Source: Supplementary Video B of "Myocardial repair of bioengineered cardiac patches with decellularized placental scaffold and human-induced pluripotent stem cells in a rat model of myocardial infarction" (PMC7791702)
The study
The authors seed cardiomyocytes derived from human induced pluripotent stem cells (KS1 line) onto decellularized rat placenta to make a cardiac patch. They characterise the patch in culture and test it in a rat model of myocardial infarction.

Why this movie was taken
It is part of the optical mapping of the patch's electrophysiological properties, here without any stimulation; the paper describes mapping after 7 days. The patch is loaded with the calcium-sensitive dye fura-2 AM, whose signal reports intracellular calcium. Left: colour-coded map labelled dF (fluorescence change); the colour scale is not given. The paper states 100 x 100 pixels covering 1 mm², so the map should be about 1 mm wide. Right: signal over time at one map point, pixel (68,27), joined to the map by a line; 819 ms per horizontal division, 6.154% per vertical division. The dashed vertical line appears to mark the current time. The clock under the map reads 3440 ms in the first usable frame and 8016 ms in the last. The methods give 8 ms per frame over 8 s, but the figure legend also mentions 2 ms sampling.

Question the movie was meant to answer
Without stimulation, does the calcium signal change across the patch, and if so, where, when and in what spatial pattern?

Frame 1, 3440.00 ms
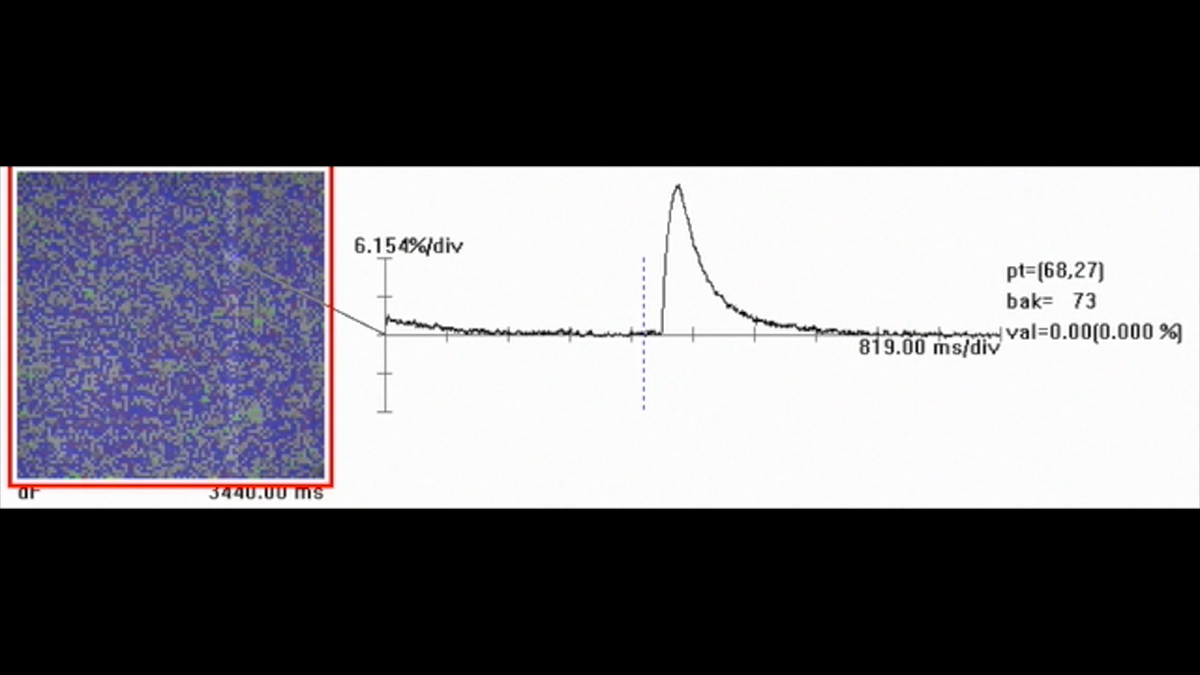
The patch is a sheet of human iPSC-derived cardiomyocytes living on decellularized rat placenta, a matrix scaffold stripped of its own cells. In cardiomyocytes generally, an action potential opens L-type calcium channels, and the entering calcium triggers further release from the sarcoplasmic reticulum. Contraction follows, then SERCA and the sodium-calcium exchanger clear the calcium. Immature iPSC-derived cells often fire spontaneously, and gap junctions can pass excitation between neighbours. With no stimulus given, fura-2 tests whether the patch activates itself, and whether about 1 mm of tissue does so together, as a travelling wave or in isolated patches.

At 3440 ms the cells are at rest, in diastole: the map is scattered pixel-scale speckle with no coherent active region, most likely noise around baseline, and the selected point reads 0.000%. Its trace, already drawn for the whole recording, shows the cursor on a flat baseline roughly 250 ms before a steep rise to about 24%, if each tick is one division, followed by a decay of about two seconds. The small declining signal at the start is probably the tail of an earlier transient, which would imply slow beating, but one full event cannot establish a rhythm. Whether neighbouring cells join in cannot yet be told.

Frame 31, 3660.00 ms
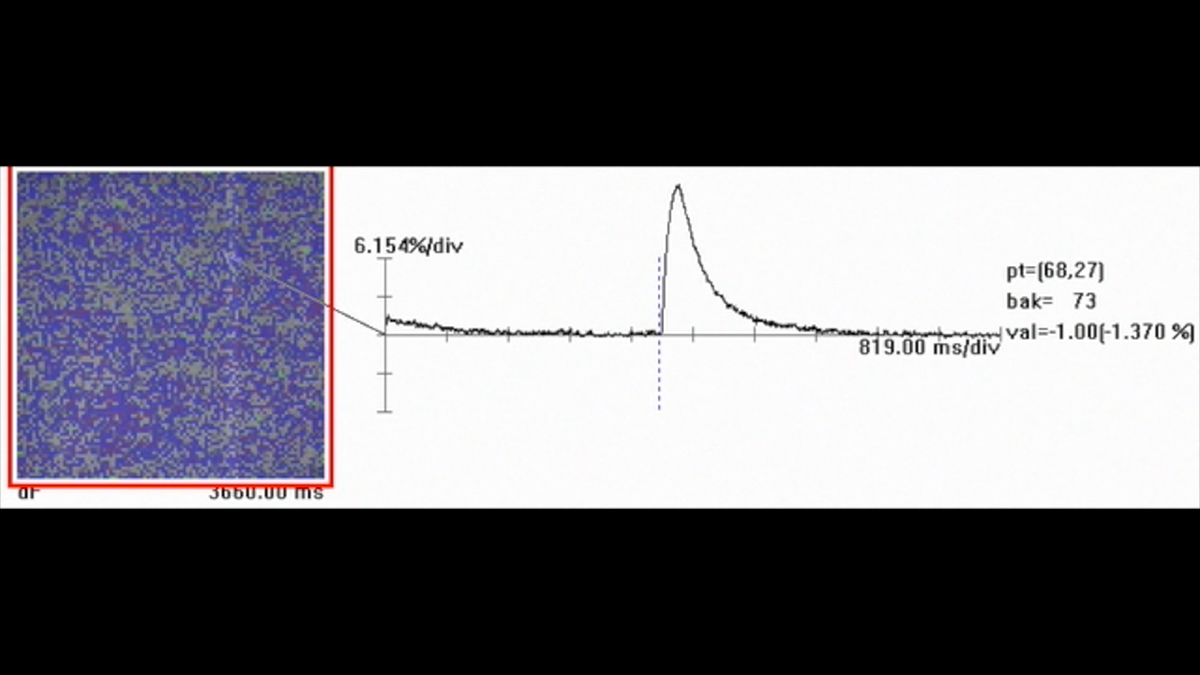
The cardiomyocytes stay in diastole throughout these 220 ms, with resting calcium low and steady right up to the foot of the next transient. Isolated pixels and small clusters keep flickering without persisting or growing, and the selected point reads between 0 and about -5.5%. One count there equals 1.37%, so these dips are a few counts of noise, not falling calcium; the plotted trace lacks them and is probably smoothed.

The cursor now sits only about 35 to 40 ms before the upstroke, yet no region of the map has visibly fired. No large area therefore leads the selected point by more than about 40 ms, which argues against a very slow wave already crossing this millimetre. A faster wave entering from outside, a nearby focus or near-simultaneous firing all remain possible. Pacemaker cells may be depolarising toward threshold, but fura-2 does not report voltage, so that remains a guess.

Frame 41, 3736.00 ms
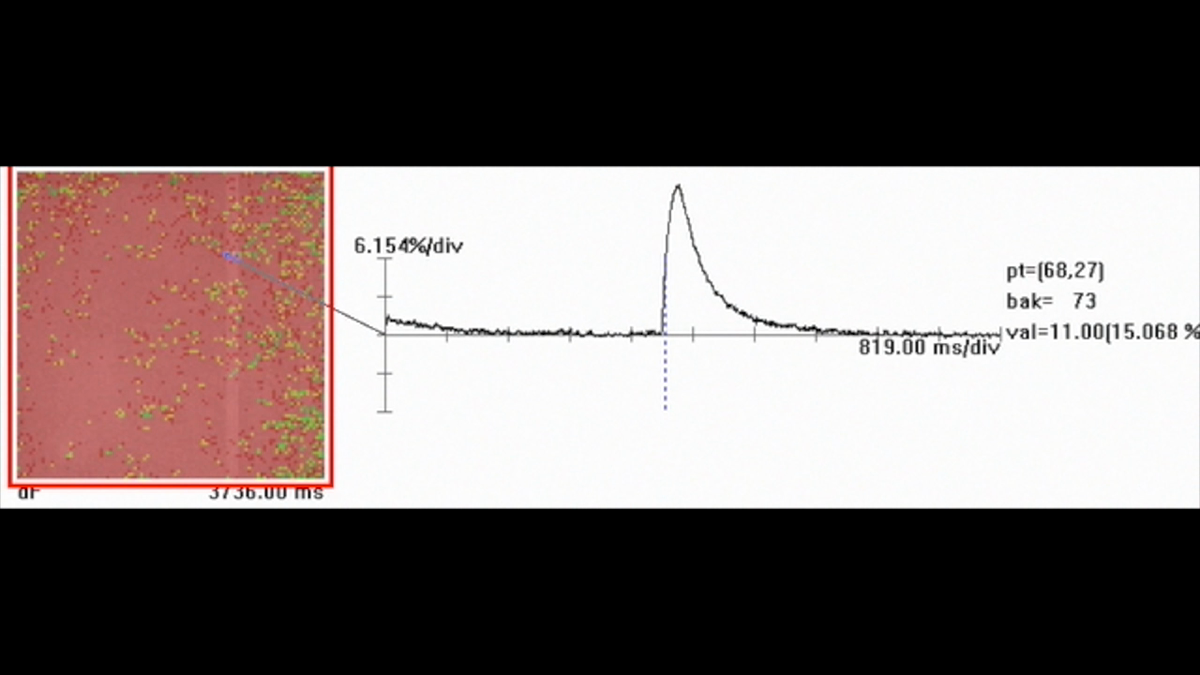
The patch has fired without stimulation: within 76 ms, cardiomyocytes across essentially the whole mapped millimetre go from diastole into the rising phase of a calcium transient. Nearly every pixel has shifted together, and the selected point reads 15.07%, about 60% of its coming peak, which its trace reaches roughly 175 ms later. So the point's transient belongs to a tissue-wide beat, not to an isolated cell.

Probably an action potential spread through gap junctions, and each cell then released its own stored calcium; calcium diffusing from cell to cell would be far too slow. A crossing within 76 ms implies at least about 13 mm/s. Faster conduction, or near-simultaneous arrival from outside the field, fits equally well.

Pixels with a different, probably lower, signal are densest along one lateral margin, beyond the selected point, with a few near the opposite upper corner. These cells may be lagging, or they may be sparser or poorly dye-loaded. One frame cannot separate delay from amplitude, so origin and direction remain unknown.

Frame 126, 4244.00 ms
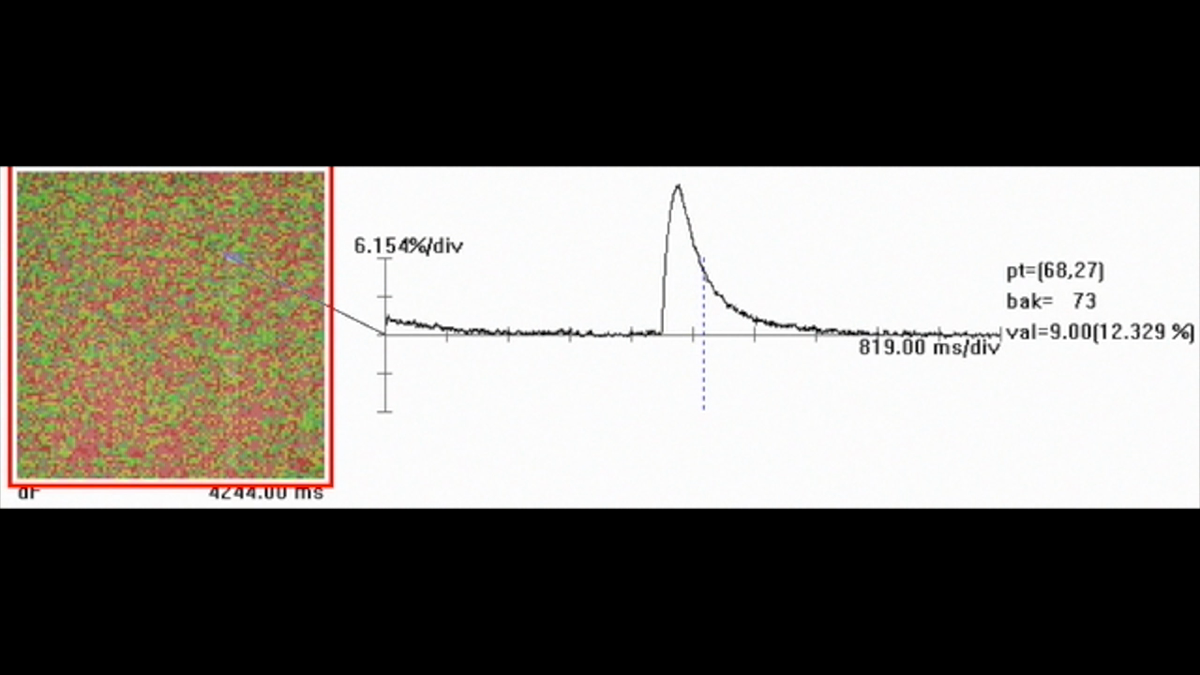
The patch completes its calcium upstroke as one unit, then starts clearing calcium. By 3808 ms almost the whole mapped millimetre is active, including the margin that held back at 3736 ms, so those cells do respond. The selected point's trace peaks at about 24% near 3910 ms and is down to about 10%, a little over 40% of peak, by 4244 ms. A reading of 6.85% on the way down, at 4172 ms, is absent from the trace, so probably noise.

The rise from foot to peak takes a little over 200 ms, but half of it is done in under 60 ms; the fall to half takes nearly 300 ms. That asymmetry is expected when release is abrupt and SERCA and the exchanger then pump calcium away; fura-2's own calcium binding may prolong it.

Signal drops out first near the upper corner opposite the lagging margin, then as a broad mosaic, with no recovery front along the axis of the field. That corner also has the dimmest resting fluorescence, and drop-out elsewhere follows resting brightness closely. The pattern therefore mostly reflects weaker dye signal, from loading, cell density or illumination, rather than earlier recovery or a smaller calcium rise. The map is saturated around the peak, hiding amplitude differences.

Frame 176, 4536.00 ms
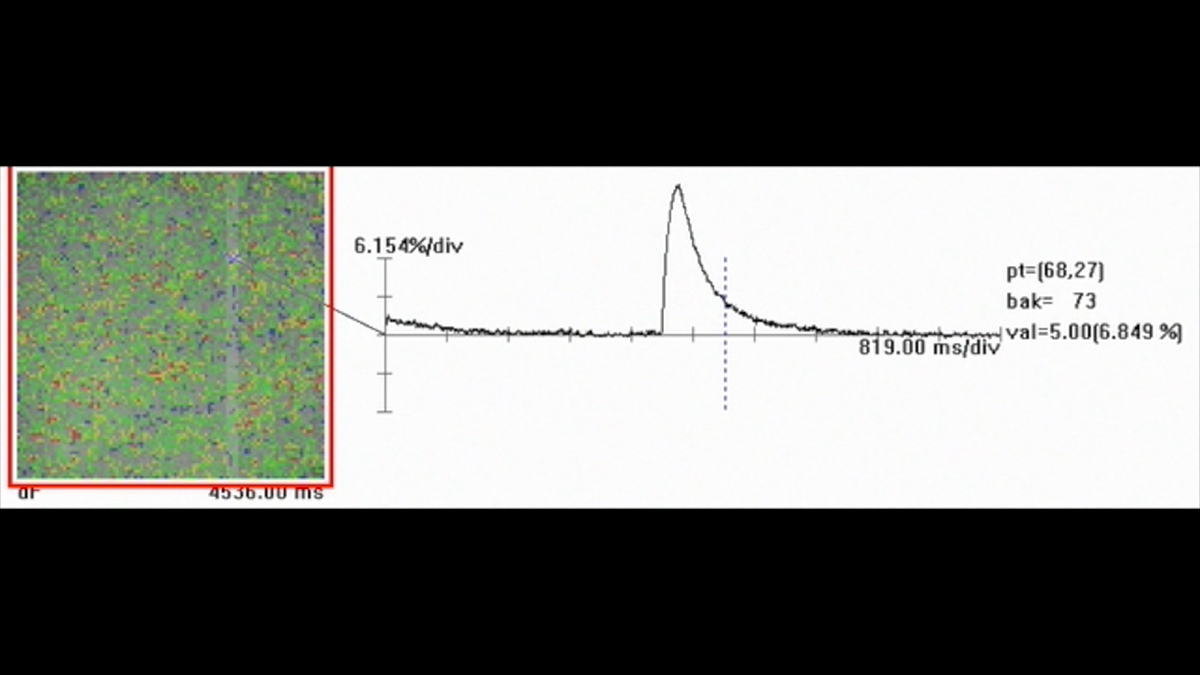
The cardiomyocytes keep clearing calcium together, and the fall is slowing: the selected point's trace drops from about 10% to 5% in these 292 ms, after losing about 13 percentage points in the previous 360 ms. Removal by SERCA and the sodium-calcium exchanger typically slows as cytosolic calcium falls, so a roughly exponential tail is expected, though fura-2 may lengthen it. The point's readings scatter between 6.85% and 9.59%, only two counts apart, so the brief rise is not renewed release.

High-signal pixels thin out across the whole millimetre, with no recovery front and no second activation. They last somewhat longer in the lower part of the map than near the upper edge. The lower part also has brighter resting fluorescence, so the same relative calcium rise would stay visible longer there; larger transients or slower clearance are not needed to explain it. The straight pale strip through the selected point's column is a detector artefact, not a line of recovered cells: the same strip sits in the same place in the isoprenaline recording.

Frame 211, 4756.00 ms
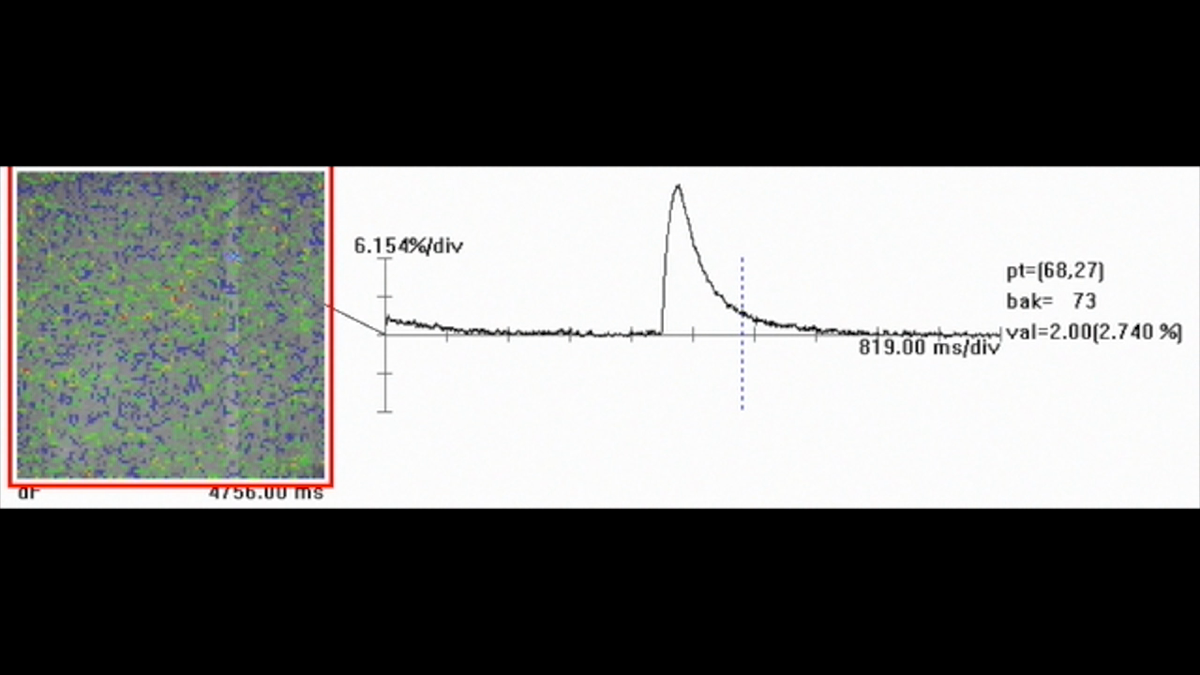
The cardiomyocytes are now in the late tail of calcium clearance, approaching diastole together without a second activation. The selected point's trace falls only from about 5% to 3.5% over these 220 ms, after losing about 5 points in the previous 292 ms, and roughly 15% of its peak remains. SERCA and the sodium-calcium exchanger are probably working ever more slowly as their substrate runs low, with dye buffering perhaps prolonging the tail. The live reading drops by three counts and then sits at 2.74%, which is compatible with the smoother trace, given its noise.

High-signal pixels become sparse across the whole millimetre, and the excess that lasted in the lower part is gone by 4756 ms: the remaining ones are spread almost evenly, slightly more in the middle. Low-signal pixels are now commonest along the dim upper edge. The lower region's advantage was therefore not a lasting difference between cells, and what is left looks like noise near baseline plus uneven dye brightness, not a recovery wave.

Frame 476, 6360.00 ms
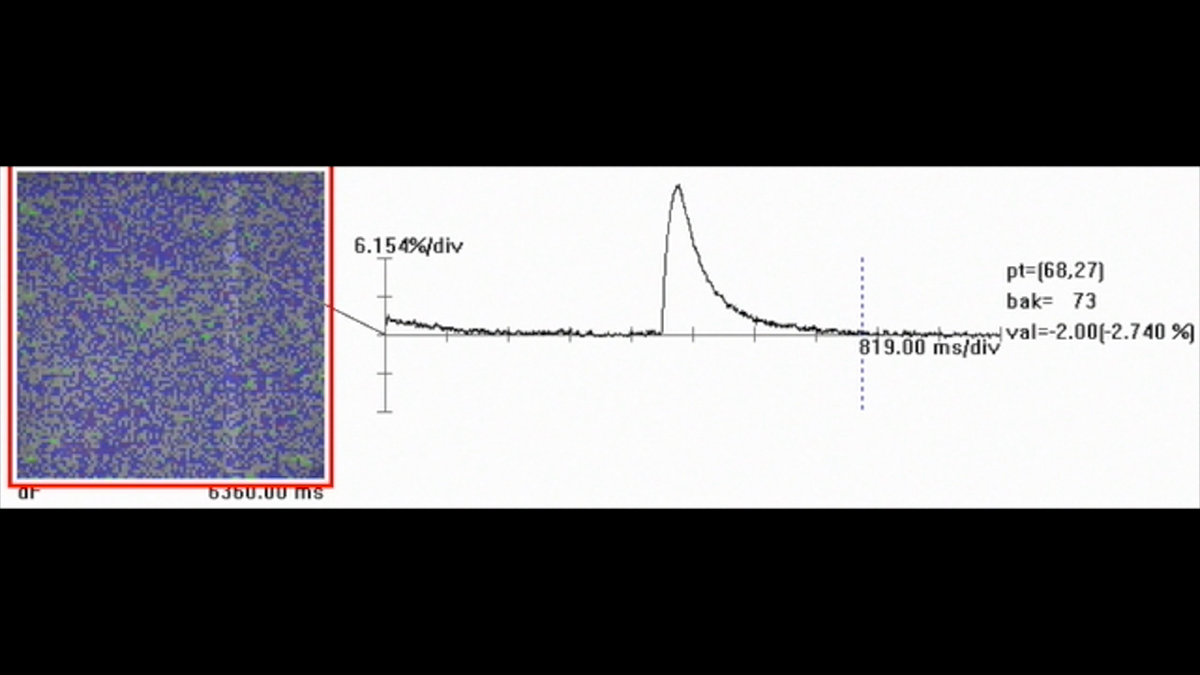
The cardiomyocytes finish clearing calcium and return to diastole across the whole mapped millimetre. Most of the remaining high-signal pixels are gone by 5268 ms, after which the map creeps down to a nearly uniform low speckle. The selected point's trace falls from about 3.5% to within a few tenths of a percent of baseline around 6200 ms, roughly 2.3 s after its peak; this late tail decays with a time constant of about 0.7 s. No recovery front or local reactivation appears. The live reading scatters between about -7% and +4% from 5268 ms, below zero on average, so its zero is probably a little offset; this is not calcium falling below rest.

The patch stays quiet for more than 2.6 s after its upstroke. The trace begins with a tail near 2.3%, a level this transient reaches about 1.3 s after its upstroke. If the two beats had similar shapes, they were roughly 5 s apart, or about 12 per minute. Slow pacemaker depolarisation could set that pause, but calcium alone cannot show it.

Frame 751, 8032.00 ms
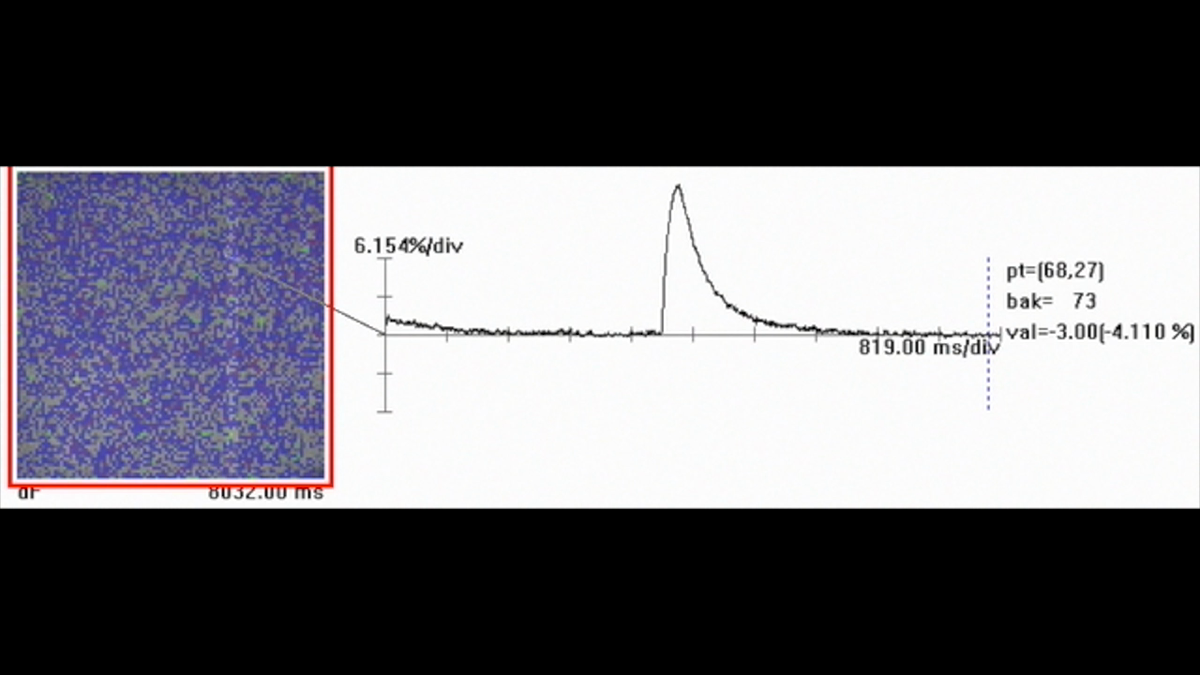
The cardiomyocytes remain in diastole for these 1.7 s, with no second beat anywhere in the mapped millimetre. Small clusters of slightly higher signal come and go without persisting, growing or joining, so they look like noise rather than local calcium release. The selected point's readings scatter between +2.74% and -5.48% but average about -2%, which again suggests an offset zero, while its trace stays flat.

The trace runs flat to its end near 8190 ms, so the patch stays quiet for about 4.5 s after its upstroke. If it beats regularly, that means no more than about 13 beats per minute, compatible with my estimate of 5 s; the next beat would fall after the recording. Slow pacemaking or intermittent firing could both explain the pause.

Overall, the unstimulated patch fires once, almost together, and recovers together. That supports functional coupling across this millimetre, but the origin and direction of activation remain unresolved.

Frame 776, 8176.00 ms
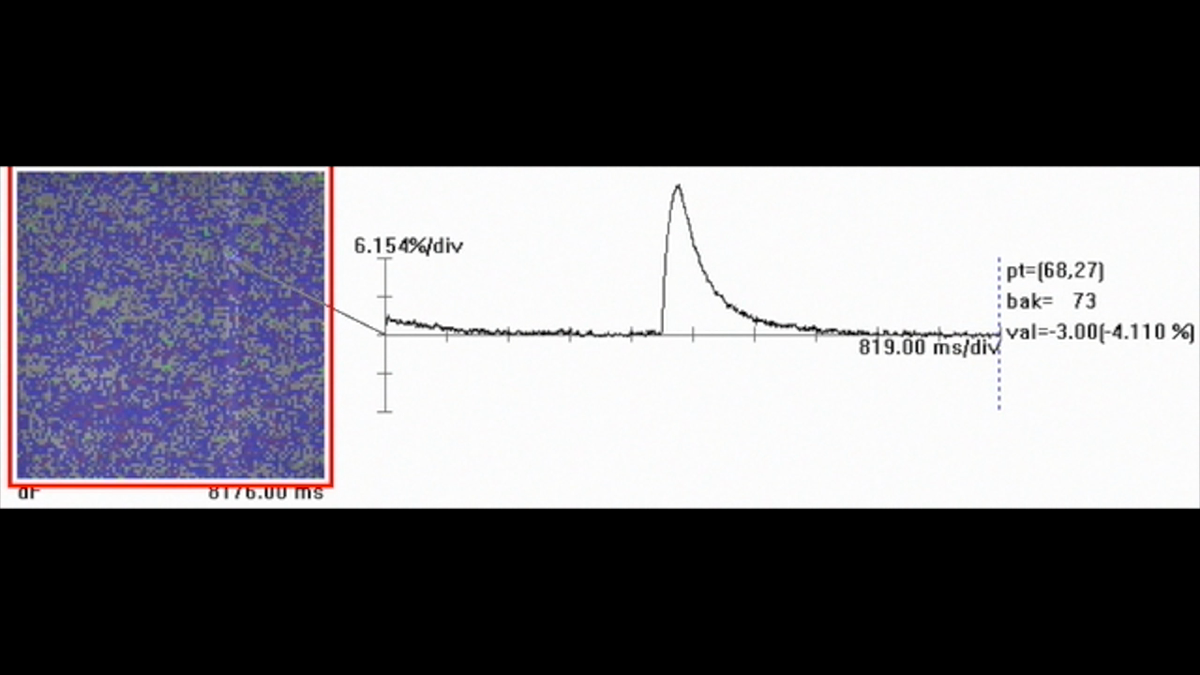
The cardiomyocytes stay in diastole for the final 144 ms, and the recording ends without a second beat. A small cluster of slightly raised signal appears left of centre in the last map. It was absent 72 ms earlier and there is no later time point to test whether it grows, so it is more safely read as noise than as local calcium release or the start of a new beat. The selected point reads between -4.11% and -5.48%, a one-count difference within its earlier scatter, and its trace stays at baseline.

The patch therefore shows one complete spontaneous transient, then about 4.5 s of quiet. I should be more cautious about the roughly 5 s beat interval: the declining signal at the start fits an earlier transient's tail, but dye bleaching or settling illumination could also produce it. A longer recording would be needed to tell regular slow pacemaking from intermittent firing.

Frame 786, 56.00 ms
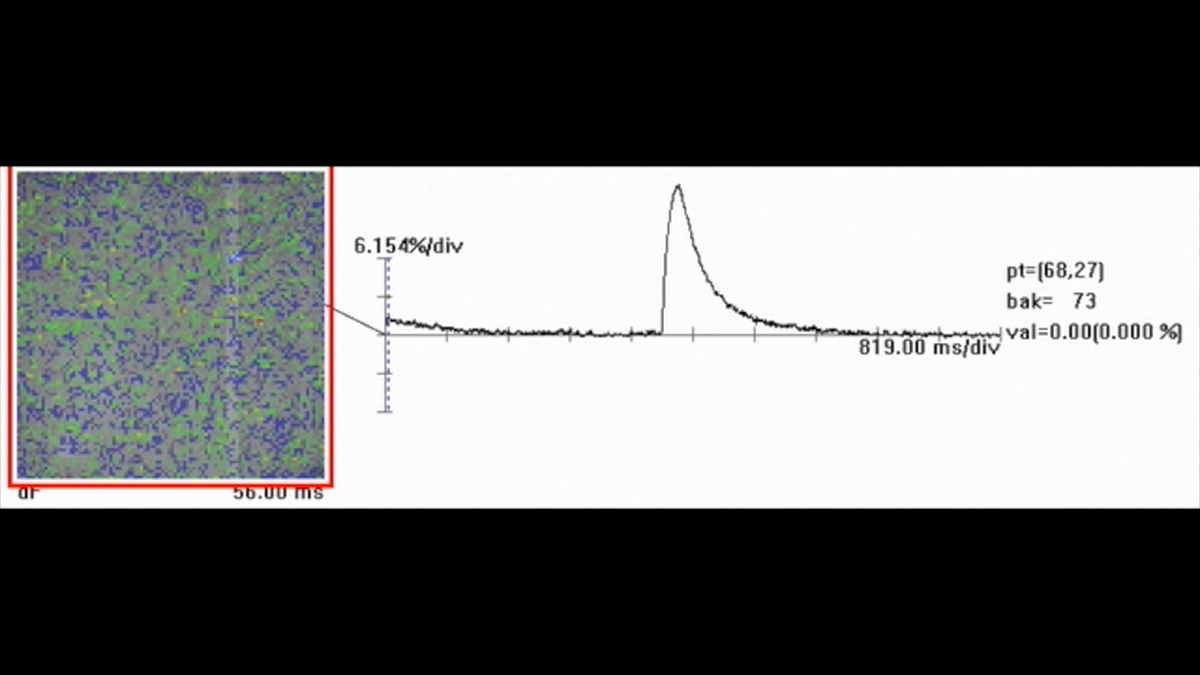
The movie has looped back to the start of the same recording, so the change from 8176 to 56 ms is not a second beat. What the return does show is the opening state: at 56 ms, cardiomyocytes across the whole mapped millimetre give a slightly higher signal than in the diastole at the end, with no active region or front. The selected point's trace is also raised here, by about 2.5%, so the early elevation is shared across the tissue.

On the plotted trace it fades with a time constant of nearly 0.8 s, close to the 0.7 s of the recorded transient's late tail, and then stays flat. This fits cells finishing calcium clearance after an earlier, unseen tissue-wide beat, and argues against steady dye bleaching, although settling illumination would also affect every pixel. The roughly 5 s beat interval therefore remains plausible but unproven.

The live reading is 0% here, so its zero was probably set while the signal was still raised, which would explain the negative diastolic values I called an offset.

